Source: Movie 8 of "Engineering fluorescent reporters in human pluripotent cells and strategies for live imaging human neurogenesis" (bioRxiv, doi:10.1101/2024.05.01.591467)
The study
The authors use piggyBac transposons to make human pluripotent stem cell lines carrying fluorescent reporters, differentiate them into spinal cord or cerebral cortex neural rosettes, and film how the cells behave.

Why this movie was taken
It is one of a set following individual cells in cortical rosettes, about four weeks into differentiation (roughly day 28-30), made from the human iPSC line ChiPS4. No drug or perturbation is described. Cells express F-Tractin-mKate2, which labels filamentous actin, shown in greyscale. The apical side of the cells faces the rosette centre and the basal side faces the periphery. Top: whole rosette, scale bar 20 µm. Bottom: enlargement of the cyan box, scale bar 10 µm. Live confocal imaging; 19 frames, about 5 min apart, with the printed clock running from -32.2 to 64.4 min. What defines time zero is not stated, nor whether frames are single planes or projections.

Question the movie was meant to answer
What does a cell in the boxed region, away from the rosette centre, do over this period, and how is its F-actin distributed?

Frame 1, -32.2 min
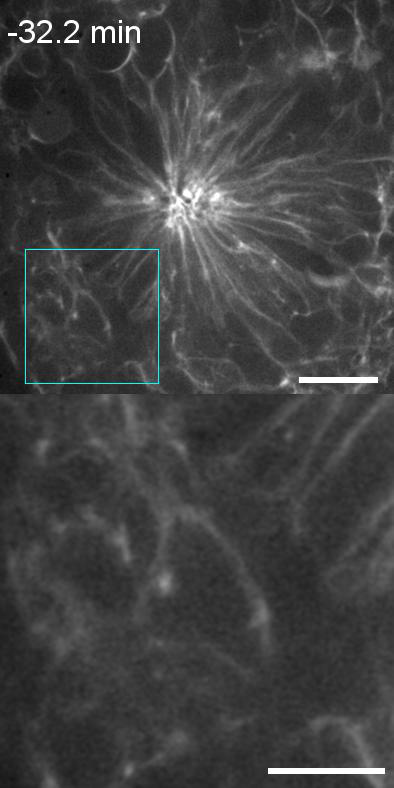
Neural progenitors have organised this cortical rosette into a small epithelium resembling the embryonic ventricular zone. Their apical ends converge on the centre, where F-Tractin-mKate2 reports the densest F-actin. In neuroepithelia generally, such actin belts underlie apical adherens junctions, holding neighbours together and constricting the endfeet. Thinner cortical actin outlines the elongated cell bodies and processes radiating toward the periphery. In comparable tissue, progenitor nuclei move to the apical surface to divide, while newborn neurons and basal progenitors, including outer radial glia-like cells, detach and settle basally, where the progenitors can divide. By about four weeks, both kinds of progeny are plausible here.

The film asks what one cell about 36 µm from the apical centre does, and how its actin cortex accompanies that behaviour: dividing, migrating or remodelling its processes.

For now, the boxed region lacks the orderly radial array. Weak F-actin forms an arch around a dark space roughly 10 µm wide, with brighter patches on both flanks and a strand leaving its apex. The dark space is probably a nucleus nearly filling its cell body, because in other cells of this line the reporter is present in cytoplasm but excluded from nuclei. A faint edge separates it from a slightly brighter zone on its basal side, probably cytoplasm. The boundary is incomplete, so the cell's full shape, and any connection to the apical surface, remain unresolved. No rounded mitotic cortex or cleavage furrow is evident, and its identity cannot be determined from actin alone.

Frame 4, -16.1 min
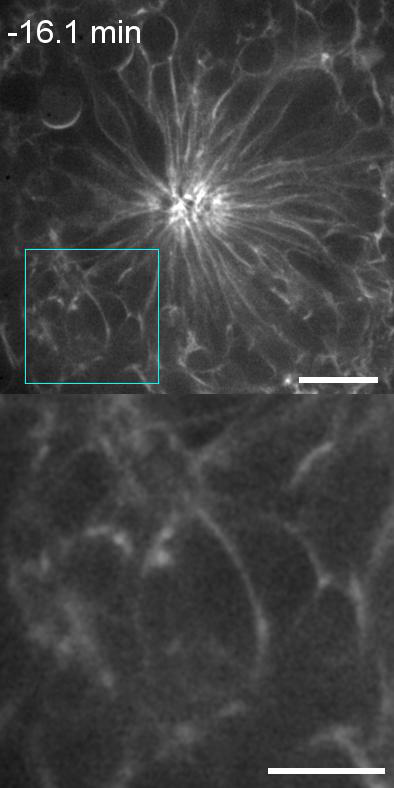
The cell beneath the arch stays tapered and interphase-like, with no sign yet of rounding or migration. F-actin on its rosette-facing flank has extended into a continuous curve, bounding a body still about 10 µm wide but at least 15 µm long. Its unchanged width gives no evidence of swelling. The dark space, probably the nucleus, fills the tip side, while a slightly brighter zone that looks like cytoplasm lies on its basal side. The opposite flank keeps its compact F-actin patch throughout, so the cortex is uneven. A slight focal drift could also reveal more of the outline.

At its tip, the cell meets a junction of strands, one running toward the rosette centre. That may be an apical process, or a neighbour's.

Neighbours change faster. On the rosette-facing side, a rounded contour appears at -21.5 min and is replaced by a three-way cell contact by -16.1 min, consistent with somata shifting between radial processes or through the focal plane.

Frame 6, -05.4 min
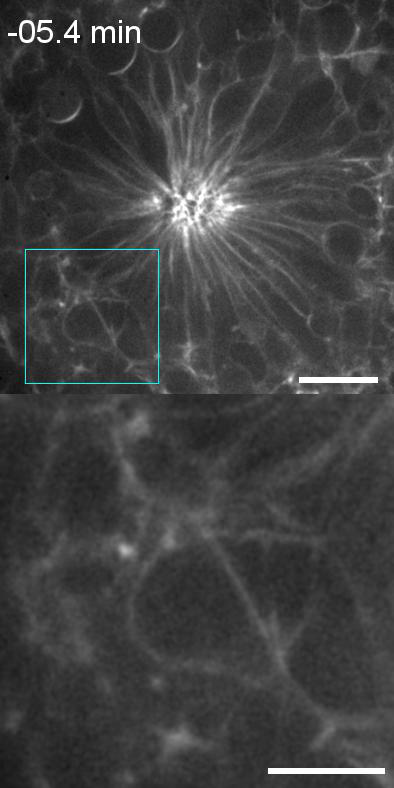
The boxed cell may be entering prophase, although mitosis is not yet shown. Its dark space, probably the nucleus, is now fully outlined and about 12-13 µm in both directions. A thin F-actin line closes its basal side by -10.7 min and is clearest at -5.4 min, with slightly brighter, cytoplasm-like signal beyond it. The line could be F-actin on the basal face of the nucleus, which other cells of this line show in the minutes before the nuclear envelope breaks down, or the cell's own basal cortex. The compact outline may therefore be partly the nucleus, so it does not by itself show that the whole cell has shortened or rounded.

The outer flank becomes smoothly curved, while the rosette-facing flank straightens, probably because the cell is pressed against a neighbour under tension. The radial array also changed by -10.7 min, so a focal shift may have helped complete the outline. The compact F-actin patch on the outer flank has given way to a thin, fairly even border, so it was transient or belonged to a neighbour.

Neighbours still meet the cell at an actin-rich node at its tip and at a spiky contact toward the basal end of the straight flank. Strands run from the node toward the rosette centre, but their ownership is unclear. No furrow is visible.

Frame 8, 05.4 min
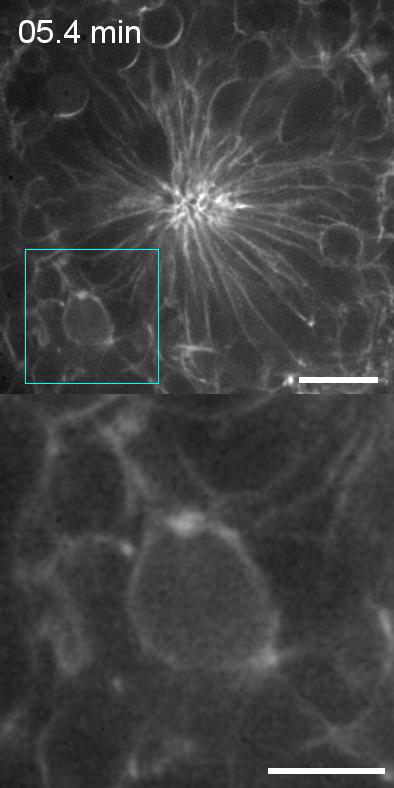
The boxed cell enters mitosis away from the apical surface: its nuclear envelope has very probably broken down between -5.4 and 0.0 min. The dark nuclear space brightens by about a quarter in that single interval, evenly and to the level of the neighbouring cytoplasm-like zone, then stays bright. This fits soluble reporter flooding the former nucleus. In apically dividing cells of this line, the dark nucleus likewise fills at time zero, so the clock probably starts at envelope breakdown. No chromatin marker is present to confirm it.

The thin F-actin line along the basal side weakens at 0.0 min, as expected if it lay on the nuclear envelope. The straight rosette-facing flank bows outward, and by 5.4 min a stronger, nearly continuous F-actin cortex encloses the cell at about 12 µm across. In other cells, such cortical tension drives mitotic rounding. The radial array also changes by 5.4 min, so focal drift may sharpen the outline.

F-actin remains uneven: the patch at the tip intensifies, and another marks the basal end of the rosette-facing flank, probably at neighbour contacts or process bases. The side strand at the tip disappears, through retraction or loss of focus. No furrow is visible.

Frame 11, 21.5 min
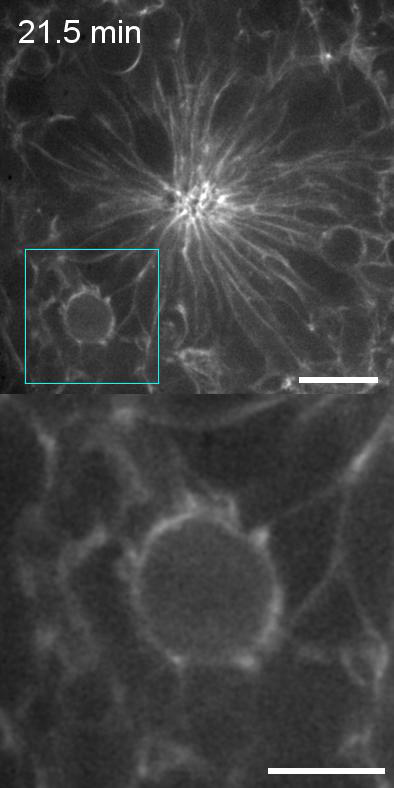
The boxed cell has now rounded up almost fully, making mitosis away from the apical surface the best explanation, although neither chromosomes nor a furrow is visible. It keeps its 12-13 µm size while losing its remaining taper and corner, so this is a change in shape without obvious swelling in this view. F-actin builds into a clearer cortical ring, especially from 16.1 min. In other mitotic cells, actomyosin tension and internal pressure produce such rounding. The interior stays evenly bright, with no dark nucleus, which fits an open mitosis.

The ring is not smooth. The lower flank patch splays at 10.7 min, then F-actin spreads along that flank, while the tip patch gives way to small peaks and loops. By 21.5 min, a knob near the tip meets a thin strand reaching a neighbouring process. These are probably retraction fibres or remaining contacts, though the strand's ownership is unclear. The forked process beside the cell may partly reflect a focal shift.

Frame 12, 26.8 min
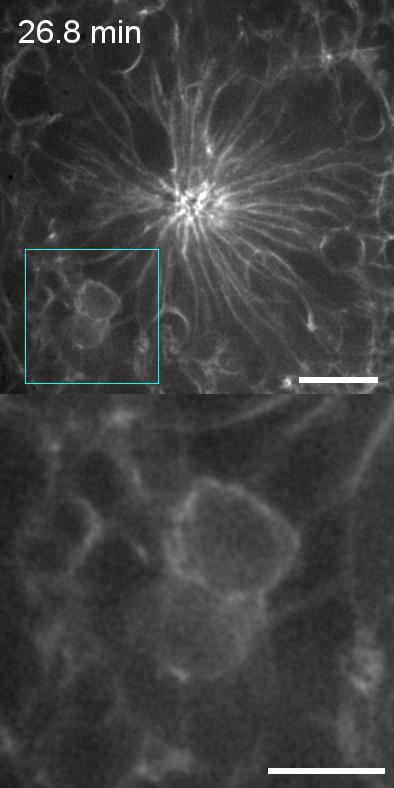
The boxed cell is dividing, which confirms that its rounding was mitotic and that mitosis took place away from the apical surface. Within one 5.3 min interval, the single sphere becomes two joined bodies about 17 µm long in total, so anaphase elongation and most furrow ingression fell between frames. F-actin marks the waist and part of the boundary between the daughters. In animal cells generally, an actomyosin ring pinches the equator there, but whether it has closed and abscission has begun cannot be resolved.

One daughter lies nearer the rosette centre, with the division axis oblique to the radial direction. Its cortex is crisp and continuous, whereas its partner looks smaller and diffuse, with a small F-actin patch at its far pole. A tilted division or partial defocus could explain that, so unequal daughters are not shown.

The knobs and loops around the metaphase-like ring have gone, probably remodelled as the cortex changed shape.

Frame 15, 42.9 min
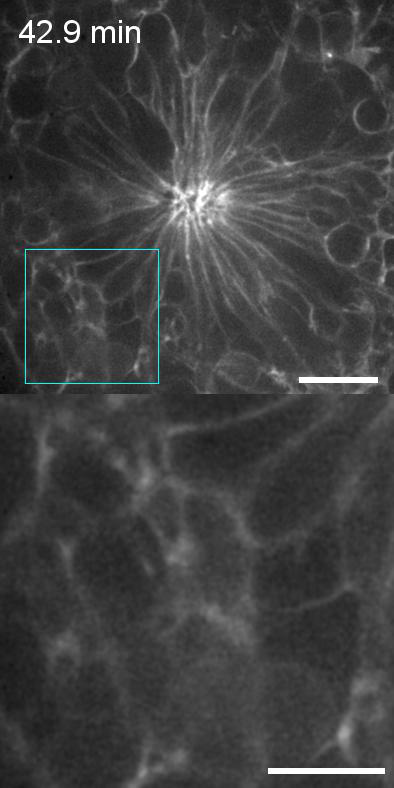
The daughters are leaving mitosis: the tense, rounded cortex relaxes and the cells are fitting back among their neighbours. The daughter nearer the rosette centre turns angular by 32.2 min, with F-actin concentrated at its corners. It then narrows from about 10 to 7-8 µm while lengthening to about 12 µm. Its cortical outline weakens as F-actin gathers in patches on its outer flank, probably at re-forming contacts or protrusions. From 37.6 min, a strand joins its rosette-facing corner to a neighbouring process, though no new process can be assigned to it.

F-actin thickens between the daughters at 32.2 min, then becomes a smaller patch that persists to 42.9 min. This could be a furrow remnant becoming a daughter-daughter contact; abscission cannot be judged.

The partner loses its outline in a broad, faint haze. It may lie at another depth as the division tilts, but similar haze was present basally before division, and by 37.6 min two pale bodies lie side by side there. The haze therefore cannot be assigned wholly to the partner. The visible daughter's interior stays about as bright as in mitosis, so reporter exclusion from a re-formed nucleus is not evident, and both fates remain unknown.

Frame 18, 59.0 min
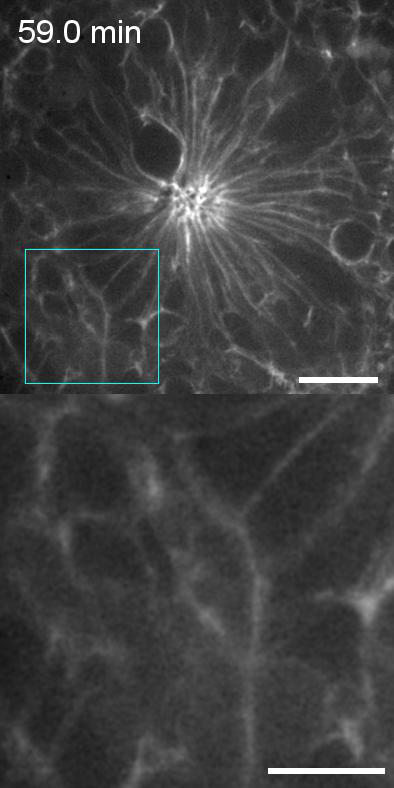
The daughter nearer the rosette centre is probably moving from post-mitotic relaxation to a polarised, spindle-like shape. By 48.3 min its angular body tapers basally, and by 53.7 min its flanks converge to a point. The F-actin patch between the daughters becomes an oblique, brighter segment along its outer flank, consistent with a division interface maturing into a cell contact.

From 48.3 min, F-actin continues basally from that point as a thin line at least 7-8 µm long. The line appears abruptly where the two pale bodies meet, so a border between those neighbours brought into focus is the likelier reading, although a basal process, regrown or inherited, remains possible. The strand toward the rosette centre forms a clear Y with the cell at 53.7 min, then fades, so a stable apical attachment is not shown. The partner remains unidentified, leaving both fates open.

Beside the apical centre, a dark wedge that has been present among the radial processes since the start becomes round between 53.7 and 59.0 min, about 11 by 13 µm, with a curved F-actin border. Its interior stays among the darkest parts of the rosette rather than filling with reporter as the boxed cell did, which argues against a cell in open mitosis. A weakly expressing cell or a fluid-filled space is plausible.

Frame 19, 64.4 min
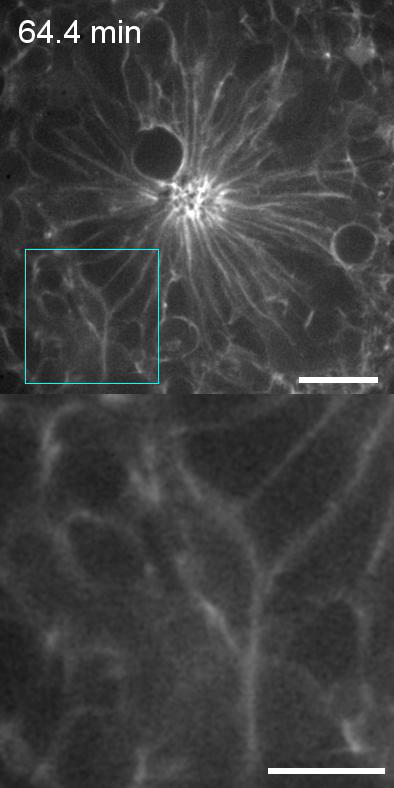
The daughter nearer the rosette centre keeps its spindle shape, with no sign of rounding again or moving away. Its outer-flank F-actin segment again reaches the basal point, closing the taper as it did at 53.7 min, which supports a maturing contact along the former division interface.

The strand from the rosette side that faded near the cell at 59.0 min rejoins its inner flank in a clear Y above the basal line, close to where it met the cell at 53.7 min. The contact therefore probably persisted and only slipped partly out of focus. Three thin F-actin lines meeting between cell bodies also look like a corner where neighbours touch, so the basal line and the strand could both be shared borders or bundles rather than this cell's own processes.

The partner remains unresolved. The film thus supports basal rounding, division and reintegration, but not either daughter's fate.

The profile beside the apical centre stays round, with a sharper border. Its interior is darker than its surroundings, unlike the boxed cell in mitosis, so low reporter expression or a fluid-filled space is more plausible than mitosis.

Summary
In this cortical rosette, progenitors join apically at an F-actin-rich centre that persists throughout, while actin-lined processes and cell borders radiate outward. About 36 µm from that centre, one cell completes a division. From -32.2 to -16.1 min it is tapered, with a patchy cortex and a dark space that is probably its nucleus. By -10.7 min a thin F-actin line closes the basal side of that space, clearest at -5.4 min; it may lie on the nucleus, as in other cells of this line before mitosis. Between -5.4 and 0.0 min the interior brightens by about a quarter and the line weakens, so nuclear envelope breakdown is the best reading. The cell then rounds to 21.5 min at a fairly constant 12 µm as F-actin gathers into a cortical ring. In other animal cells, actomyosin contraction and internal pressure drive such rounding [PMC4696517], and a contractile ring then pinches the equator.

By 26.8 min, 22-27 min after the apparent breakdown, the cell has become two joined bodies, with F-actin at the waist. From 32.2 to 42.9 min the visible daughter becomes angular and its cortex weakens as F-actin gathers at contacts. From 48.3 to 64.4 min it is spindle-shaped among connecting strands. Its partner is lost in a haze that other cells may share. Focal drift may contribute to several outline changes.

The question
The boxed cell rounds and divides away from the apical centre, and its visible daughter then fits back among its neighbours. F-actin is thin and discontinuous at first (-32.2 min), and outlines the dark space more evenly at -5.4 min, perhaps partly along the nucleus. It forms a strong but knobbly ring at 21.5 min, densest around the tip. It marks the division interface at 26.8 min, then shifts to contact patches (42.9 min) and a segment closing the daughter's taper (53.7 and 64.4 min).

The movie answers the question clearly for rounding and division, but only partly overall. It does not show chromosomes, furrow ingression, abscission, the second daughter's shape, ownership of the attached strands, or either cell fate.

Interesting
1. The soma makes no obvious jump before dividing, unlike the mitotic somal translocation of many outer (basal) radial glia. In human fetal tissue, however, about a quarter of basal radial glia with processes divide without moving [PMC11098750]. An intermediate progenitor fits the few TBR2 (EOMES)-expressing cells the study reports at this stage; a stationary radial glia-like cell or a displaced apical progenitor remains possible. Confidence is moderate that it stays in place within this view and low on identity. Test: volumetric imaging with a chromatin reporter, then staining for EOMES, HOPX and SOX2.

2. Knobs and loops cluster near one end of the mitotic cortex and disappear by 26.8 min. The division axis, about 35° from radial, places a daughter at that end. They could be retraction fibres or contacts that help orient division, as proposed for other cells [PMC7521479]. Confidence is high in the asymmetry, low in function. Test: mosaic membrane labelling with spindle imaging, then laser-cutting the fibres.

3. A round, dark profile at the rosette periphery persists from -10.7 to 64.4 min without visibly dividing, and a dark wedge beside the apical centre becomes round by 59.0 min. Neither interior fills with reporter as the boxed cell's did. These could be low-expressing or arrested cells, or fluid-filled spaces, so roundness alone is poor evidence of mitosis. Confidence is moderate that the peripheral profile is not in ordinary mitosis. Test: DNA, membrane and viability dyes, with phospho-histone H3 staining.

